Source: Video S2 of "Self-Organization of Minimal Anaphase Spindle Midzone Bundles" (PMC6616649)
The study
The authors mix purified proteins in a flow chamber, with no cells, to ask how freely nucleating, dynamic microtubules become arranged in the presence of human PRC1 (a microtubule crosslinker) and human KIF4A (a plus-end-directed kinesin), two proteins of the anaphase spindle midzone. They also use computer simulations.

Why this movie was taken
It is the condition with PRC1 but without KIF4A, for comparison with the mixture of both. Red is Alexa647-labelled pig brain tubulin (12.5 µM); green is PRC1-Alexa546 (20 nM); places with both signals can look yellow. Nothing is fixed to the glass; methyl cellulose keeps the filaments near the surface. Single-panel TIRF microscopy at 30°C. The printed clock runs from 0 to 33 min; the caption gives times after nucleation was started by a temperature shift, but the methods say imaging began about 2 min after the mix was added. Frames are probably 18 s apart. Scale bar 10 µm.

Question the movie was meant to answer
With PRC1 as the only added microtubule-binding protein, how do the microtubules become arranged over time, and where along them is PRC1 found?

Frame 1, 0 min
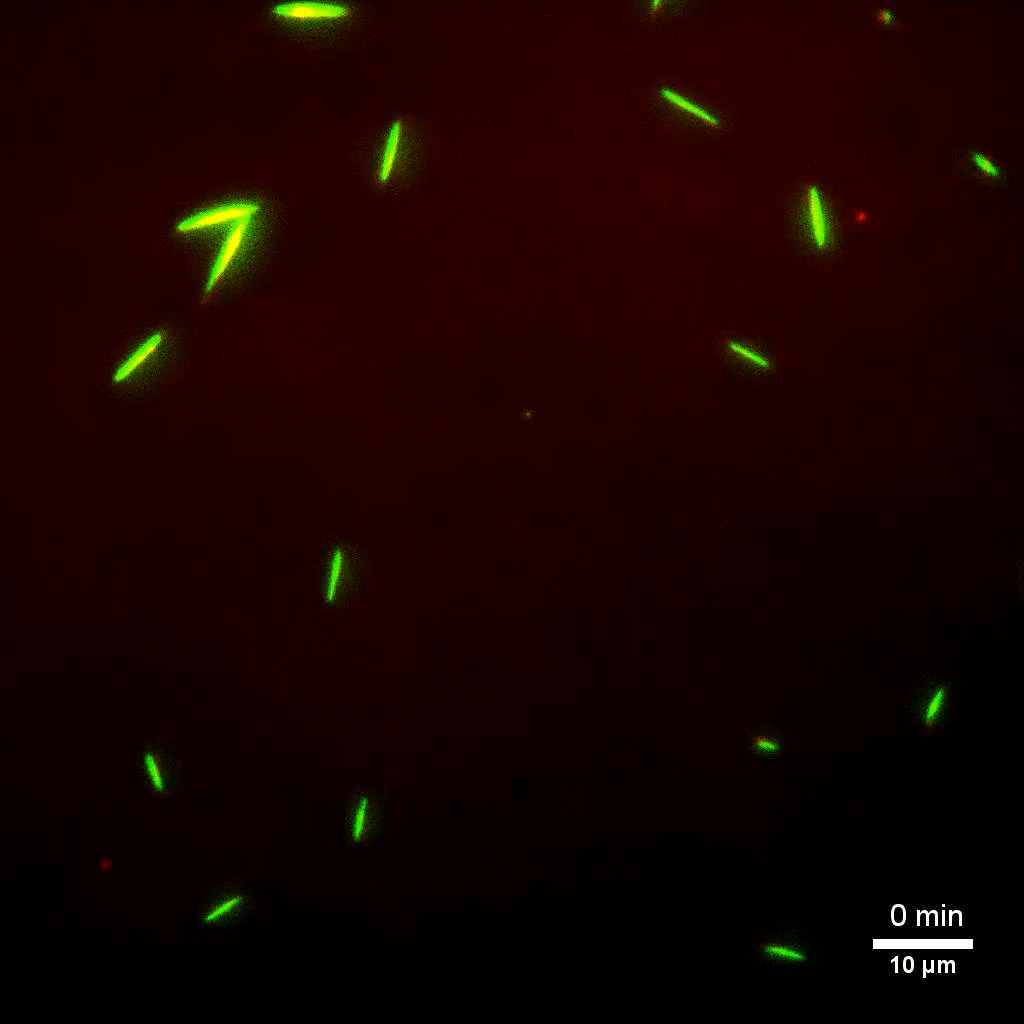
The system is a minimal version of the anaphase midzone: αβ-tubulin that nucleates its own microtubules, plus PRC1, a dimeric crosslinker with a microtubule-binding region at each end. In other reconstitutions PRC1 binds single microtubules weakly and strongly prefers overlaps between antiparallel ones. With no KIF4A to carry PRC1 toward plus ends, slide filaments or slow their growth, the test is what nucleation, growth, diffusion and crosslinking can build alone, and whether PRC1 stays confined to part of each structure.

Assembly is already under way at clock 0, as expected if imaging began about 2 min after mixing. Short, straight, well-separated rods, roughly 2–8 µm long, lie at many angles, so there is local assembly but no shared order. PRC1 covers nearly the full length of each rod, with no separate central band. The larger rods have tapered ends and more tubulin signal in their middles, which suggests several microtubules already bundled side by side; the thin ones could contain only a few. Two rods meet at their ends in a V, touching without being aligned. Bare single microtubules are not evident, though the weak tubulin signal over free-tubulin background could hide them. Filament polarity is not labelled, so antiparallel pairing remains an inference.

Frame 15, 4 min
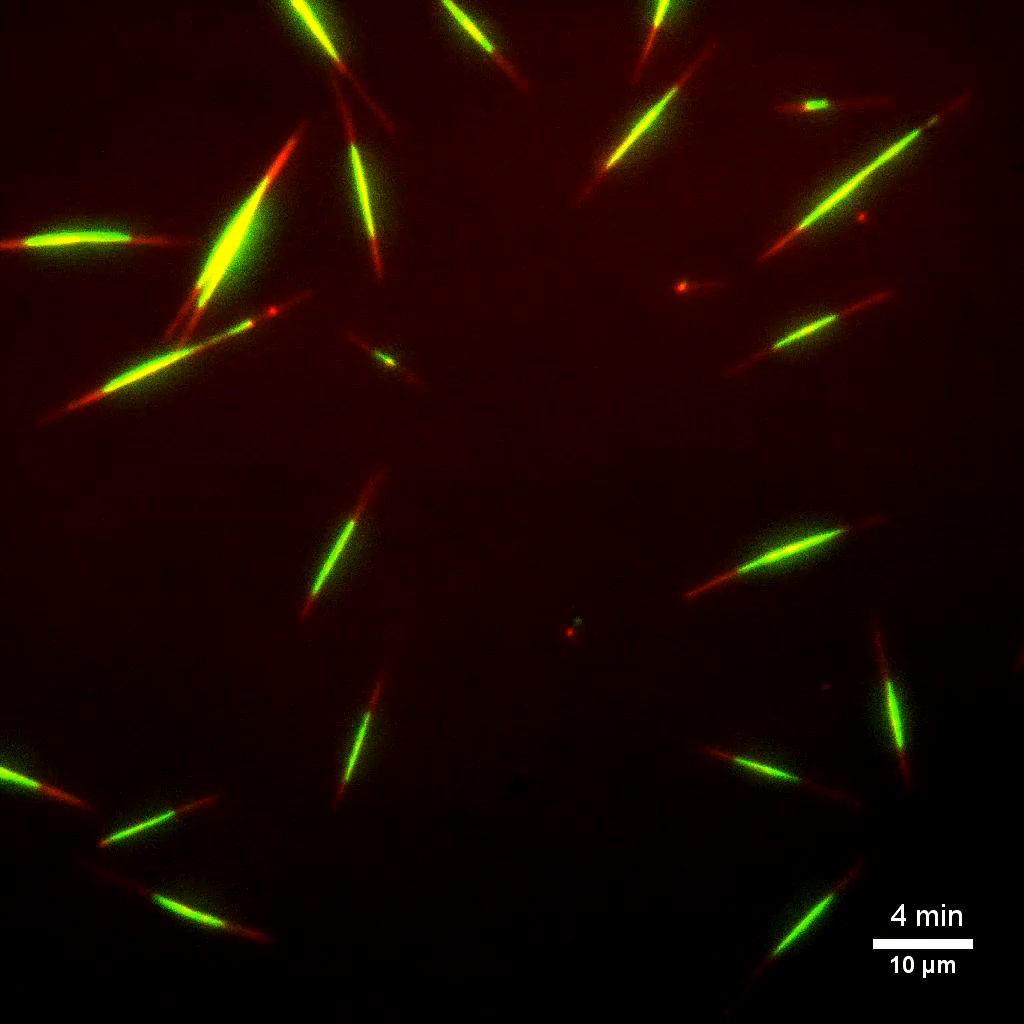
The microtubules are growing out past the regions PRC1 crosslinks, so the fully coated rods have become bundles with a PRC1 centre and PRC1-poor tips. Most tips become clear after about 2 min. One typical bundle lengthens from about 5 to 18 µm, roughly 1.5 µm/min per end, while its PRC1 zone reaches only about 7 µm. Probably antiparallel microtubules have outgrown their partners' minus ends, leaving plus ends pointing outward, opposite to a midzone. PRC1 depletion from solution could also limit coating, but the sharp borders favour overlap geometry. A tubulin speck with a faint, PRC1-free filament fits weak binding to single microtubules.

More rods arrive already coated, taking the number near the surface from about 19 to 26, so bundles are also forming in solution. Rods swing freely at first and settle by about 3 min as they lengthen.

Bundles also merge. The V closes between about 1 and 2 min into one thick bundle, probably zippered by PRC1 and methyl cellulose crowding; two bare tails still splay from one end, suggesting crosslinking holds less well there. Nearby, a small assembly meets a bundle's growing tip and is pulled into line, with PRC1 along the join.

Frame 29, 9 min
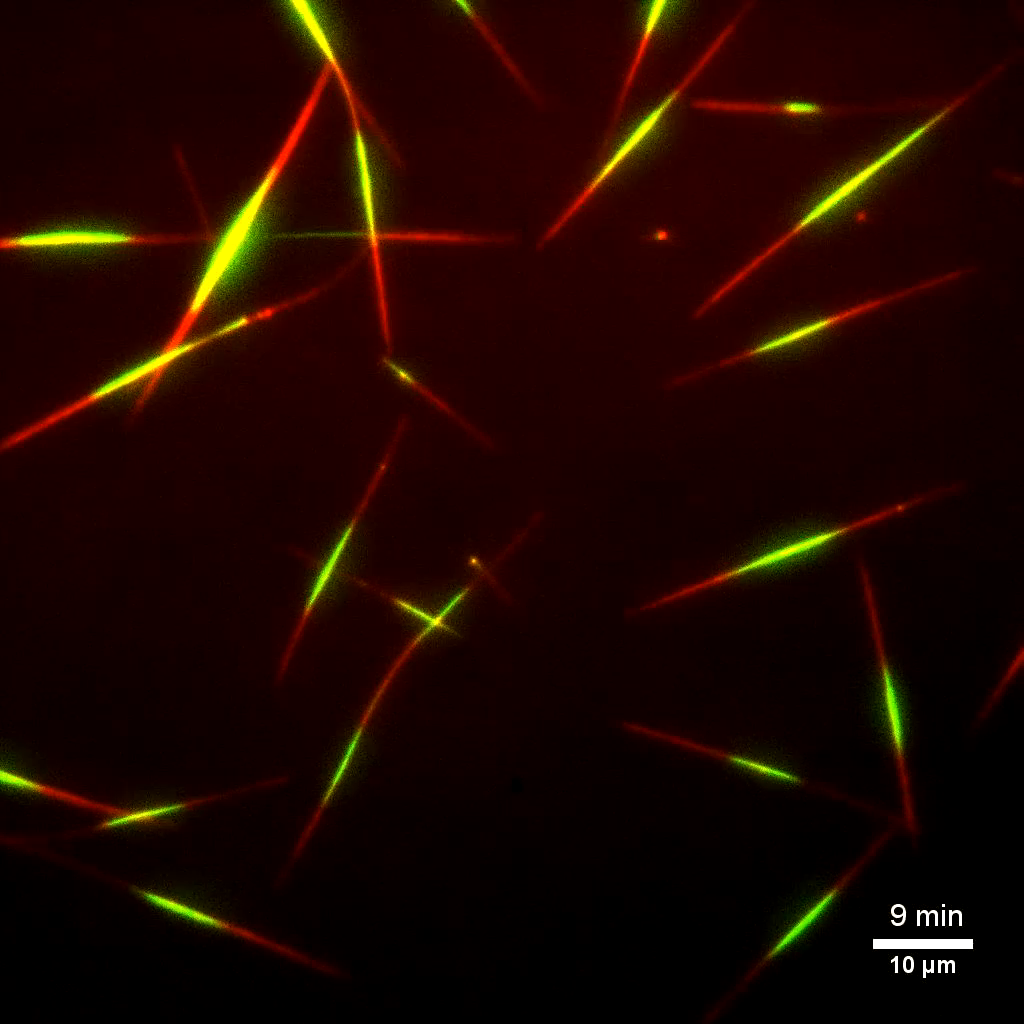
The microtubules keep growing outward while their PRC1 zones stay nearly fixed. A well-isolated bundle lengthens from about 18 to 33 µm, still roughly 1.5 µm/min per end, but its PRC1 zone only goes from about 7 to 8 µm. This strengthens the idea of an antiparallel overlap near the minus ends, with plus ends outward. Without a motor, nothing seems to slide the partners or carry PRC1 along the arms.

Those arms remain dynamic. One small bundle's arm, about 10 µm long and touching a neighbour, shrinks back to its PRC1 zone in under a minute near 8 min, passing through half length while the opposite arm persists; this is probably catastrophe.

Bundles still arrive from solution: a crossed assembly lands at about 6 min and a long filament with a thin PRC1 zone at about 7.5 min. One arm of the crossed assembly meets a neighbour's arm at a shallow angle, and within about 2 min the two lie along one curved line. PRC1 along this join then rises slightly above the level on other arms, as expected if outward plus ends now pair antiparallel. Steep contacts stay as crossings or tip-to-tip meetings without a new strong PRC1 zone. The thick bundle's splayed tails close despite little PRC1, probably through crowding.

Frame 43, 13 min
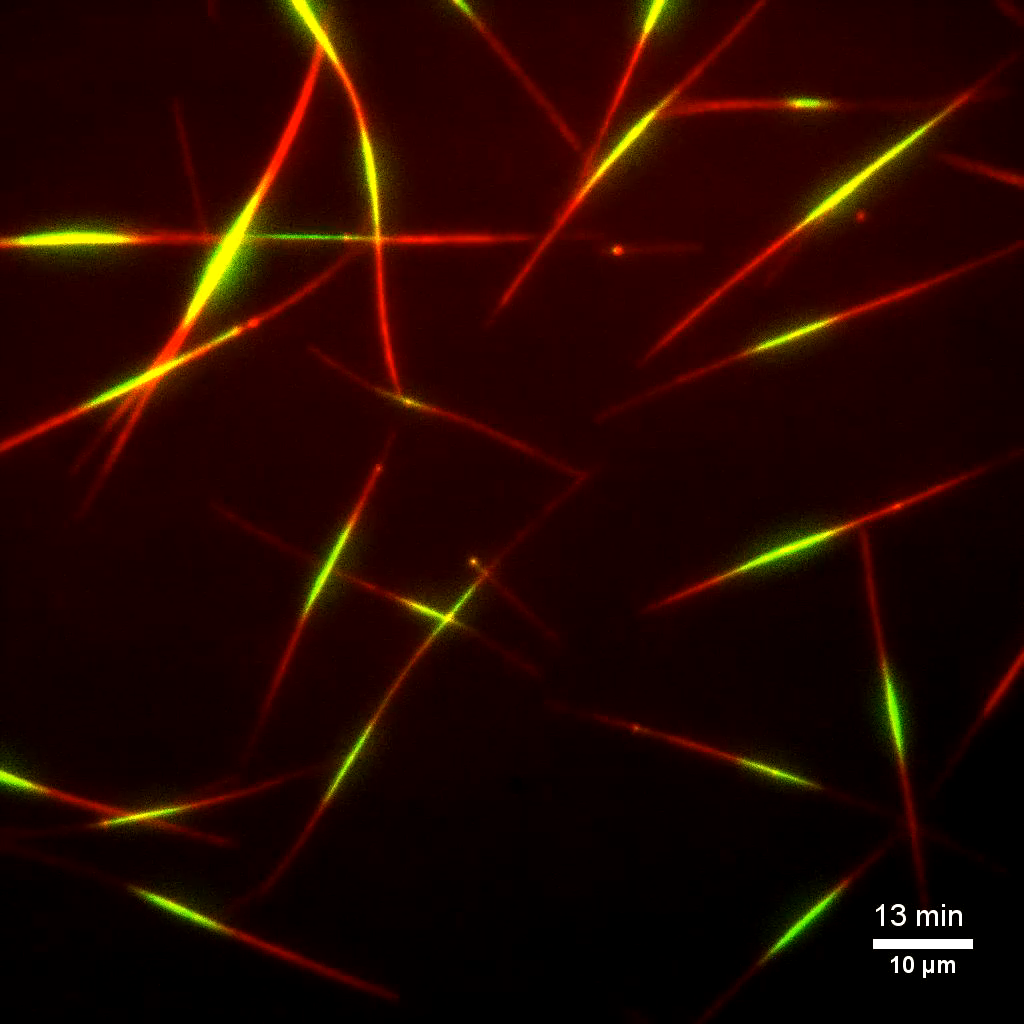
The microtubule arms keep growing, and they now push on one another, bending and shifting whole bundles without rearranging their PRC1 zones. The well-isolated bundle now exceeds 45 µm, with one end outside the field, while its PRC1 zone stays at about 8 µm.

One long arm grows against a small bundle, curving as it carries that bundle's PRC1 focus about 3 µm ahead of it. Polymerisation force probably drives this, with no motor needed. The thick bundle also shifts back by about 1.5 µm, away from its blocked upper tip.

The small bundle's lost arm regrows to about 10 µm by 13 min and is still extending, so this was dynamic instability rather than detachment. Its other arm meets a tip without gaining strong PRC1.

The thick bundle's lower tails splay again, so their earlier closure was not stable. On the filament that landed beside it, the thin PRC1 segment more than triples in brightness between about 8.5 and 9.7 min; its tubulin signal more than doubles in the same step, so it most likely settled closer to the surface. PRC1 on the two arms zippered earlier rises more gradually, with no matching rise in their tubulin, which looks like real recruitment to a new overlap.

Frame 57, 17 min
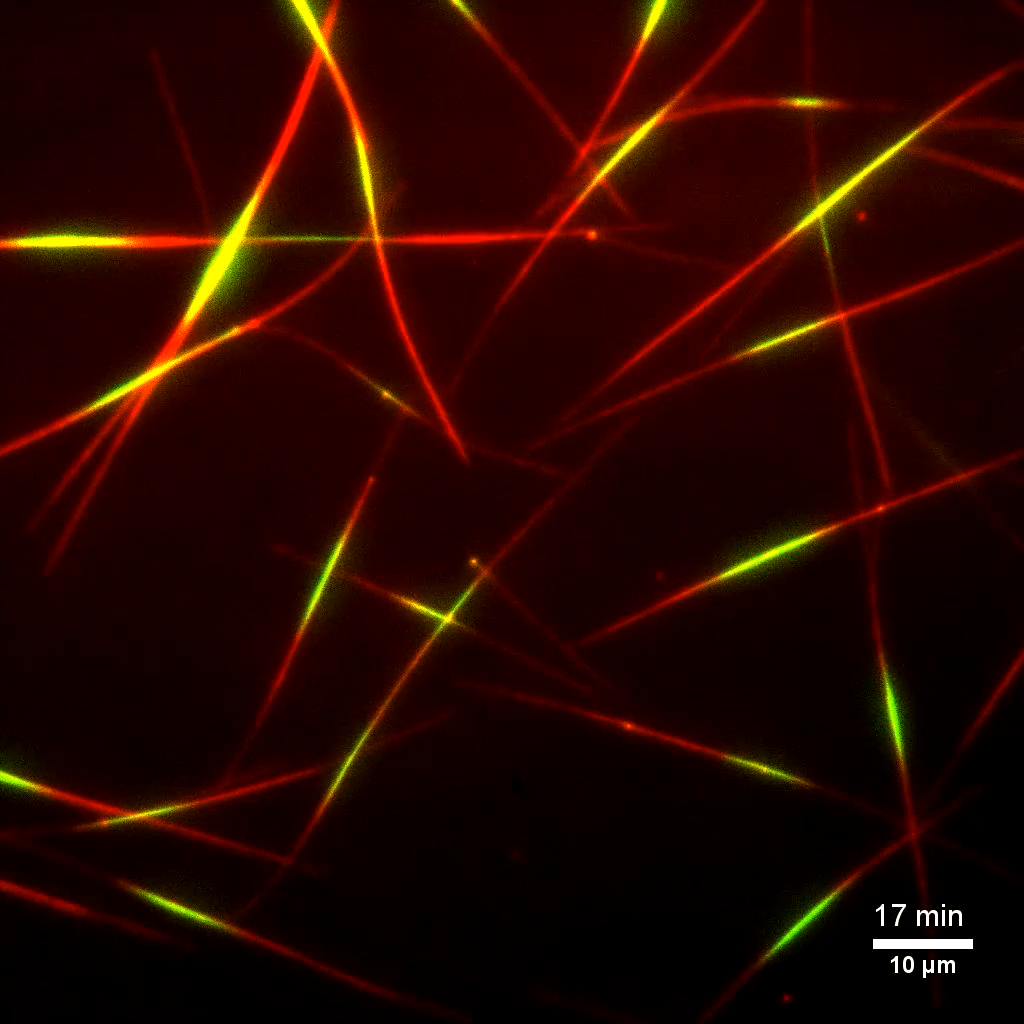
The microtubules are still outgrowing their crosslinked cores, turning separate bundles into a crowded web of arms. The well-isolated bundle's free arm gains about 7 µm, while its bright PRC1 zone stays near 8 µm. Where its tip converges with a neighbour's at a shallow angle, no new strong PRC1 zone forms. The arms zippered earlier, between the crossed assembly and its neighbour, do gain PRC1: their level reaches several times that on other arms with similar tubulin, though it stays far below a core, and their curve straightens. If both arms carry plus ends outward, antiparallel pairing outside the cores is possible but slow or limited.

The arm that was pushing the small bundle slips past its PRC1 focus by about 14 min and grows on, briefly showing a forked end that suggests several microtubules. The focus moves back about 2 µm, consistent with released strain, while the small bundle's regrown arm bends into a neighbour.

One arm of the crossed bundle becomes about 8 µm shorter within a minute, just before 14 min, through depolymerisation or lifting. A long filament with a faint PRC1 zone appears abruptly, so it probably landed.

PRC1 on the thin segment beside the thick bundle drops by about a third by 14 min and then holds, while its tubulin does not fall, so PRC1 was lost or bleached there.

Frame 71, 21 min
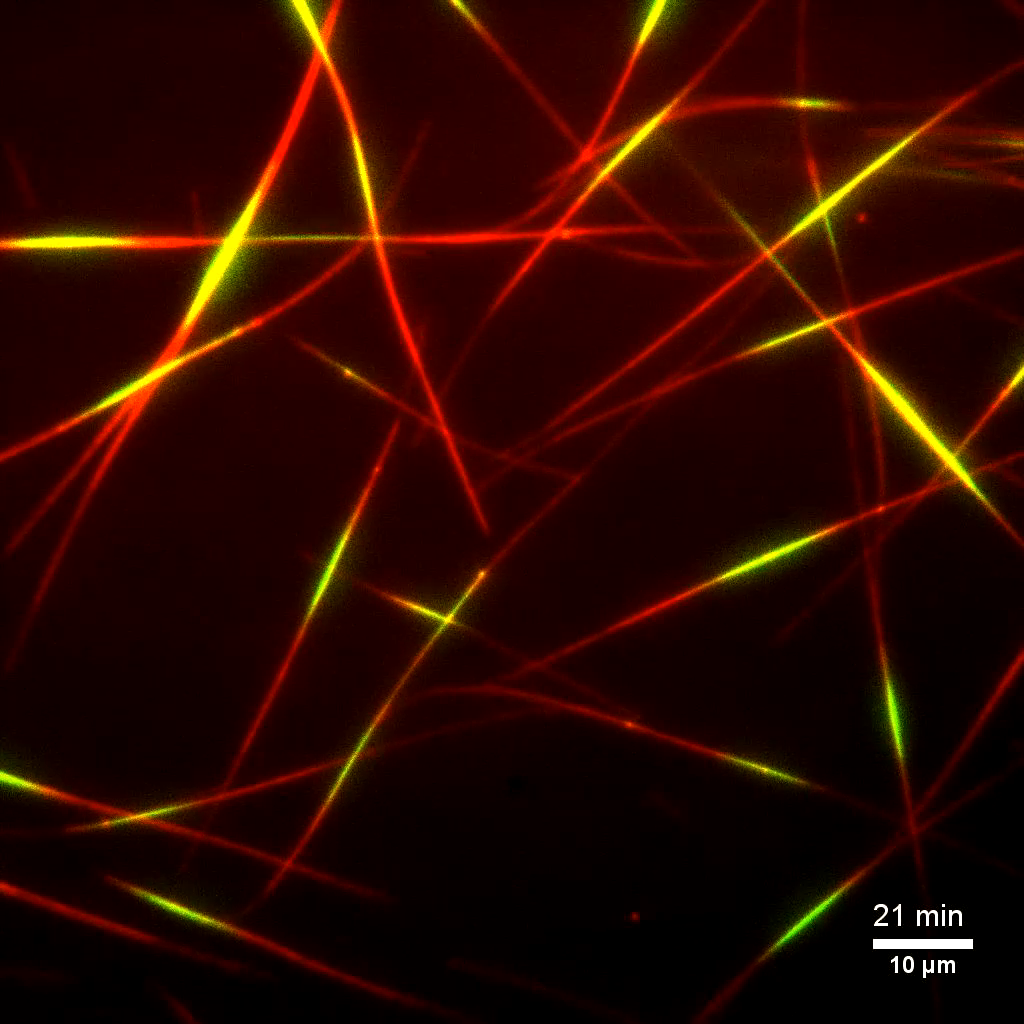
The microtubules have built the same architecture away from the glass. A thick bundle, only a blur near the well-isolated bundle at 17 min, snaps into focus by 19 min as it settles toward the surface. It arrives with PRC1-poor arms and a strong PRC1 zone about 18 µm long, so overlap length varies between bundles. A fainter, separate PRC1 zone lies along its far end. Where it crosses other bundles, no new strong PRC1 patch forms.

Bundles already at the surface keep extending their arms, many by about 6–7 µm, while their bright PRC1 cores scarcely change. Their borders are less sharp than early on, however: faint PRC1 shoulders now reach 1–2 µm onto the arms at each end of the isolated bundle. Slow minus-end growth lengthening the overlap, or weak binding along the arms, could explain this.

The small bundle that was pushed earlier loses most of its bent arm in under a minute, between about 18 and 19 min, probably by catastrophe. The loss stops within about 4 µm of its PRC1 zone, and the stump regrows about 2 µm by 21 min. Its PRC1 focus meanwhile shifts about 4 µm toward the lost arm, as if compression from the opposite arm were no longer resisted. Arm growth and shrinkage therefore move this overlap as a unit without visibly spreading its PRC1.

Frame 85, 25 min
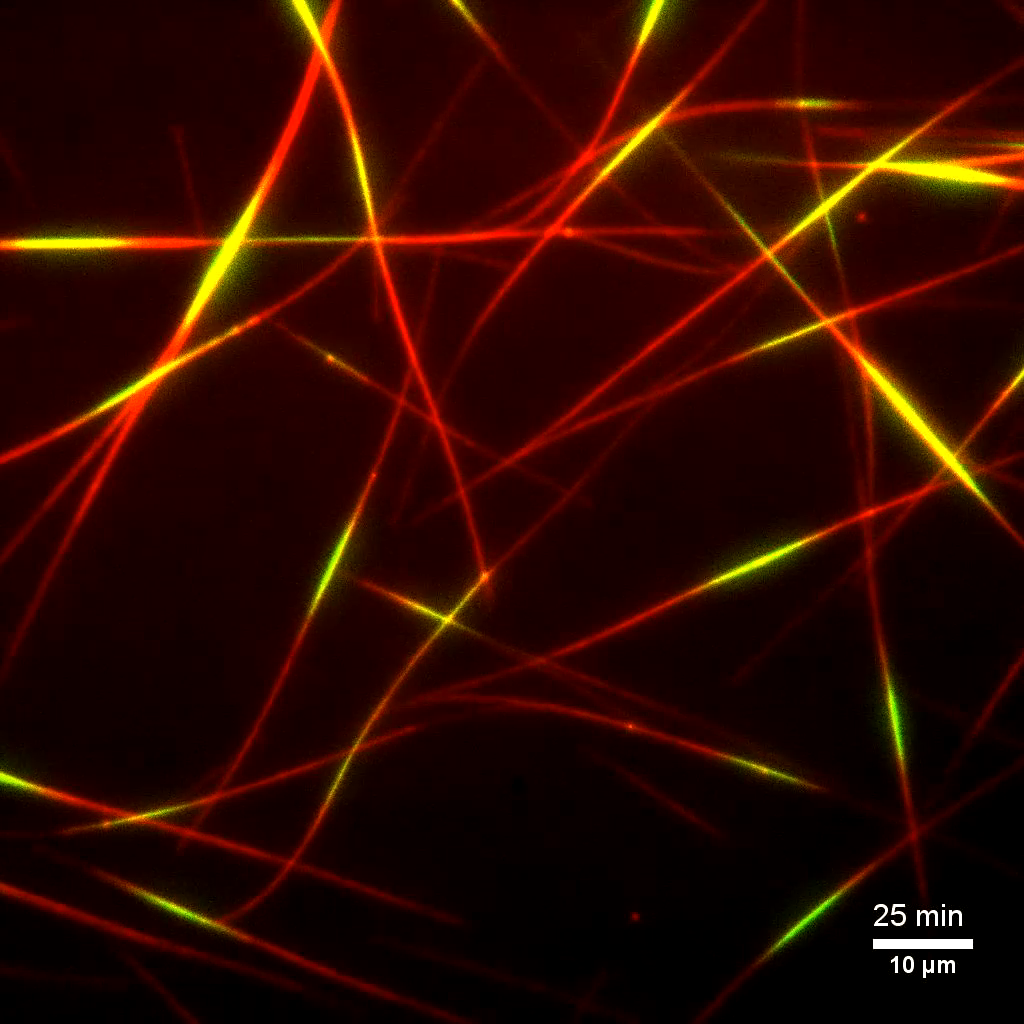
The microtubules keep extending their arms around nearly fixed PRC1 zones, and the crowded network now blocks and bends some of that growth. The long arm descending from the top bundle gains several micrometres and meets the end of a PRC1-marked filament by about 23 min. That filament's opposite arm, straight at 21 min, then curves against a neighbouring bundle. Compression between growing tips and obstacles is the likely cause, and neither contact gains a strong PRC1 zone.

Some arms do the reverse: one curved arm on the lower left is roughly 12 µm shorter, through depolymerisation or lifting out of focus.

Another thick bundle settles onto the surface between about 23 and 24 min, where only diffuse signal lay before. It brings a PRC1 zone at least 12 µm long, with PRC1-poor arms splaying on one side and a faintly coated thin extension on the other. Its sudden brightening is therefore arrival from solution, not new PRC1 recruitment.

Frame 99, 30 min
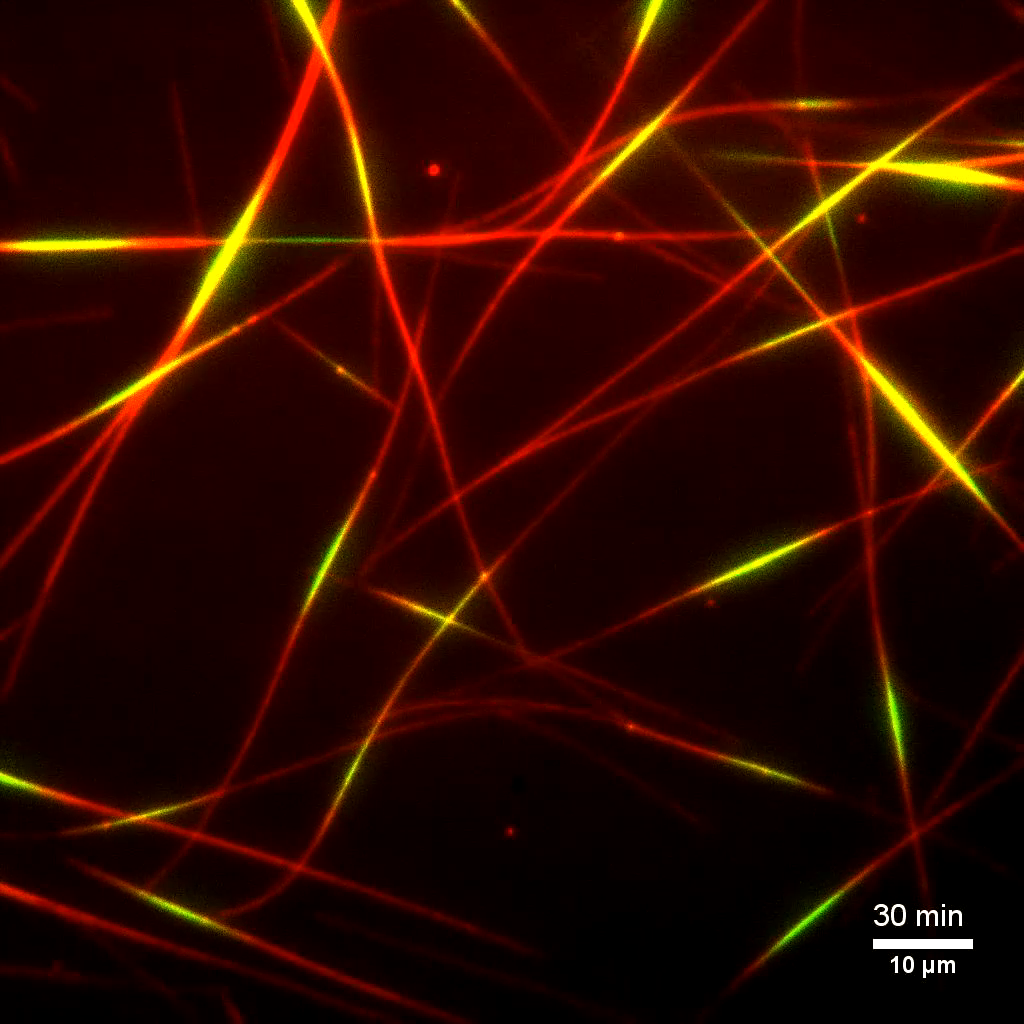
The microtubule arms are still dynamic late on, and the long ones can be lost fast. The small bundle that was pushed earlier, now with a faint PRC1 zone around a bright speck, keeps its roughly 30 µm arm until nearly 27 min, then loses most of it within about a minute. What remains is about 4 µm past the speck, near the PRC1 zone. It then regrows about 2 µm by 30 min, at just over 1 µm/min, so this was catastrophe and rescue rather than lifting from the surface. This bundle's other arm earlier stopped shrinking near the same zone and regrew too, which hints that the crosslinked overlap stabilises the lattice, but one bundle cannot prove it. A curved arm left of centre, bowed against another bundle's arm, also shrinks away by about 20 µm in under a minute near 29 min, its far end retreating first.

Other arms still gain about 7–8 µm in 5 min, so tubulin is not yet limiting. The long descending arm grows past the PRC1-marked filament, so that contact was not a lasting block. That filament's opposite arm bends further, probably through its own growth. The bright PRC1 cores barely change, and the new crossing gains no strong PRC1.

